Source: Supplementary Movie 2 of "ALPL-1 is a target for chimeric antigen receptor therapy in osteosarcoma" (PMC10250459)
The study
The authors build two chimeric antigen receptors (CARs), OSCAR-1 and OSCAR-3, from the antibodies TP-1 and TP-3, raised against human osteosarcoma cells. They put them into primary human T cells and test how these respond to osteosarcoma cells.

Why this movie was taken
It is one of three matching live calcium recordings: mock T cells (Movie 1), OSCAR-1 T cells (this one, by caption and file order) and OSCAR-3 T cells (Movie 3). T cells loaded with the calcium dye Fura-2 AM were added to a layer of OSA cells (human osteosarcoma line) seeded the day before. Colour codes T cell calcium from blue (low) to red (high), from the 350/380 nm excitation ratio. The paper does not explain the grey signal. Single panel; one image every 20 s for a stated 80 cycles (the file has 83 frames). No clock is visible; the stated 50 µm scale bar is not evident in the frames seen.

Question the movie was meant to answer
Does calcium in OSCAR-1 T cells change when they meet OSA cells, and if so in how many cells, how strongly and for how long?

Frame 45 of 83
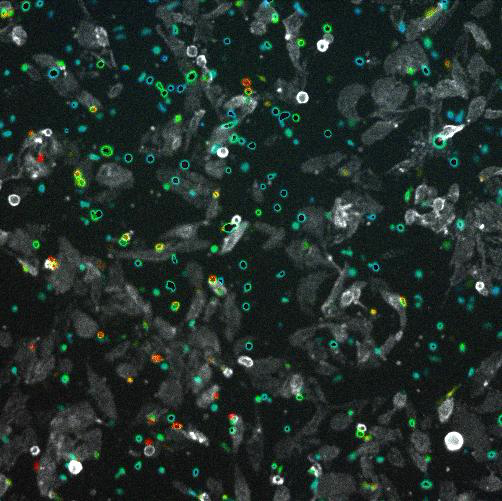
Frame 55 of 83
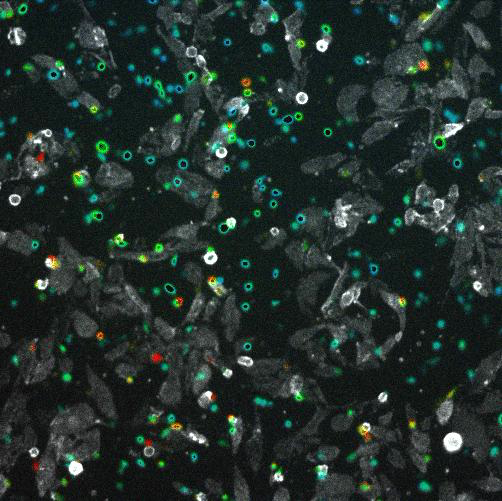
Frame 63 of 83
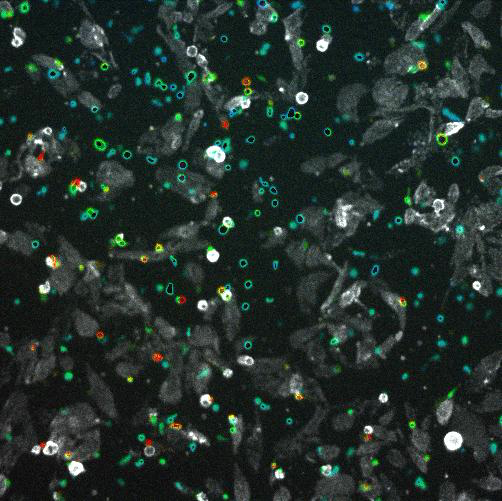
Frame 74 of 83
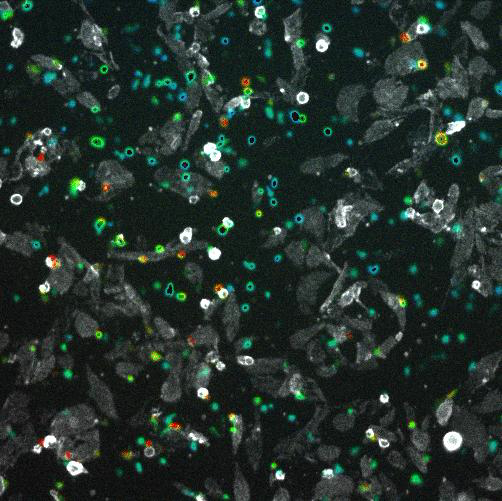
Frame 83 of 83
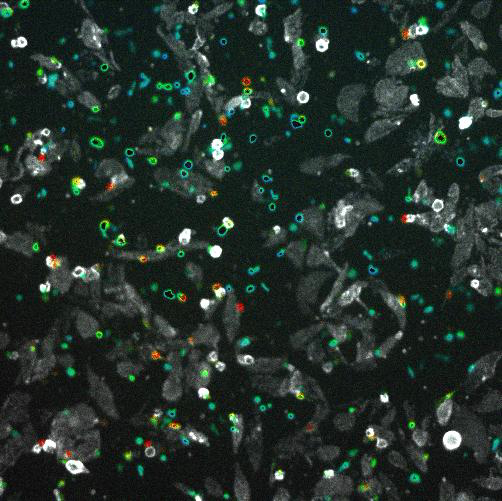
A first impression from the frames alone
T cell reaches peak calcium after its target collapses. Frames: the OSA cell shrinks to a small bright body around frames 74-78 while the T cells near it read low to intermediate. The touching T cell becomes high only at frames 80-83. Note 9 records another high T cell appearing just after a collapse. Known: damaged cells release ATP, and T cells carry purinergic receptors that raise calcium. Inference: some high readings could be a response to target failure (ATP, concentrated antigen or a tighter contact) instead of its trigger. A newly arrived T cell that happened to engage late, or T cells hidden from view, are simpler options.

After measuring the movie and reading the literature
One T cell's late calcium rise, not general
One engineered T cell did turn on its calcium signal only after the cancer cell part it touched had shrunk and brightened, but only 4 of 25 tracked T cells beside collapses in this movie and 1 of 9 in the sister CAR movie rose clearly, no more than the same cells do at random times.

First, what cannot be tested: there is no death dye, no ATP or P2X7 block and no contact marker, so the cause of this rise is open. The mock movie has one detected collapse, so it cannot serve as a collapse control.

The observation holds for one pair of cells. At the left end of an OSA strand (x411,y218), a grey lobe shrinks from 180 px at frame 71 to 109 px at frame 76 and brightens. A T cell lying against it from about frame 67-70 stays at index 0.25-0.29 through that contraction, then reads 0.45 at frame 77, 0.74 at frame 80 and 0.95 at frame 82. Mock T cells beside bright bodies do not redden, so white spill is unlikely. "Peak" overstates it: the movie ends on the plateau. Between frames 76 and 77 T cells move as far as in four normal frames (mean squared displacement 6.16 px2, against 6.57), so about 75-80 s passed and the first calcium step was not sampled. The order still stands.

The wider reading, calcium as a response to target failure, is not supported. In OSCAR-1, 4 of 25 tracked T cells at 18 collapses rose by more than 0.1; the same cells at random times give 4.3. In OSCAR-3 it is 1 of 9, 0.6 expected. Of 67 sustained onsets in OSCAR-1, 3 followed a nearby collapse (2.5 expected) and 3 preceded one (3.2 expected). The focal cell is the largest rise found, so the measure can see such a case. Three results lean the other way. High-calcium area around collapses rose (p=0.005), which I attribute from images to red attached cells being drawn in. Rises were marginally frequent against random T cells (p=0.07). High T cells are commoner beside bright bodies in both CAR movies, though that gives no order. The samples are small.

My reading for the one cell, late engagement, is inferred at about 60%. It moved onto the lobe just before signalling, and contact-to-rise delays vary widely. Against it, 24 of 53 onset tracks showed no grey contact by my crude measure, and mouse CTLs typically signal within seconds of contact. Contact tightened by contraction remains a fair rival. A second T cell on the same lobe shows no step, which speaks against a diffusible signal.

The paper shows calcium only as a contact response, in Fig 2h,i, not aligned to target death. The nearest paper opened, PMC8410835, shows deaths after several CTL encounters. What is left as new is one cell's order of events.

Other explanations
1. Contact tightening or antigen concentration caused by contraction: about 22%. For: the T cell moves onto the lobe just before the rise; the rise follows the end of contraction. Against as a general rule: 21 of 25 and 8 of 9 adjacent T cells did not rise by >0.1; median change +0.006 and -0.007.
2. Soluble signal from the dying cell (ATP and P2X receptors): about 7%. For: plausible from established knowledge; marginal p=0.07 against random T cells in OSCAR-1. Against: no excess against the same cells in either CAR movie; the second T cell on the same lobe does not step; cells next to collapses at x456,y128, x326,y43 and x207,y151 stay cyan or green. No blocker tested.
3. Calcium rise unrelated to target or contact, coinciding by chance: about 8%. For: 24 of 53 onset tracks show no grey contact by my crude measure. Against: this T cell had settled on the lobe.
4. Optical or display artefact (white spill, focus, splice): about 3%. For: a longer interval at 76-77. Against: the climb continues over f79-82, and the mock shows no reddening beside bright bodies.

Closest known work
Nearest opened: PMC8410835 (passages): Fura-2 CTLs on GCaMP tumour cells. Same: T cell calcium and target damage followed together; over 90% of B16F10 kills were preceded by two to nine CTL encounters, so a target can be doomed before the last arrival signals. Differs: mouse TCR CTLs; calcium typically within seconds of contact; no T cell rise after target death in the passages read.
Opened: PMC12955994 (passages): CAR T cells on tumour monolayers. Same: delayed triggering (peak beyond 1 h, against 3 min on a bilayer). Differs: cause given as glycocalyx and hidden antigen; not aligned to death.
Not opened, abstract only: PMC7404255, P2X7 calcium influx in T cells with ATP; PMC7386628, model of delayed multi-hit killing.
What is left as new: the order of collapse then calcium rise in one CAR T cell; a single case, with no group effect.

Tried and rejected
Measurements against my reading:
- High-calcium pixel area around the collapsed body rose in movie 2 (7.1 px, null 1.9, p=0.005) and weakly in movie 3 (p=0.07). I discount it because already-red attached T cells are drawn into the circle as the target condenses (x35,y453; x46,y263; x48,y439) and the mean index does not rise (p=0.46, 0.45). That discount is a judgement from images.
- Rises in movie 2 against random T cells at matched times: 4 of 25, 1.6 expected, p=0.07; against the same cells at random times p=0.67.
- Late in movie 2, coloured pixels beside bright bodies are more often high (20.7%) than far ones (6.8%); movie 3 9.8% vs 6.3%; mock 0.3% vs 0.9%. So high T cells do sit by dead targets in CAR movies. This fits killing contacts and also any response to death; it does not give order.
- 24 of 53 onset tracks had no grey contact by my crude measure.
Limits: the detector found 28 raw events in movie 2 (26 merged), 16 in movie 3, 1 in the mock; it missed the focal lobe beside a bright strand. The focal event was added by hand and was then recovered as the largest rise (+0.32) and as an onset at +6 frames, so the tracked measure can find a real case. The OSCAR-1 counts include it. Small or rare effects are not excluded.
Also seen: x257,y11 goes yellow after collapse and back; x280,y481 has a brief red phase but was mixed before. The first reader's 'note 9' cell was not supplied and could not be matched.

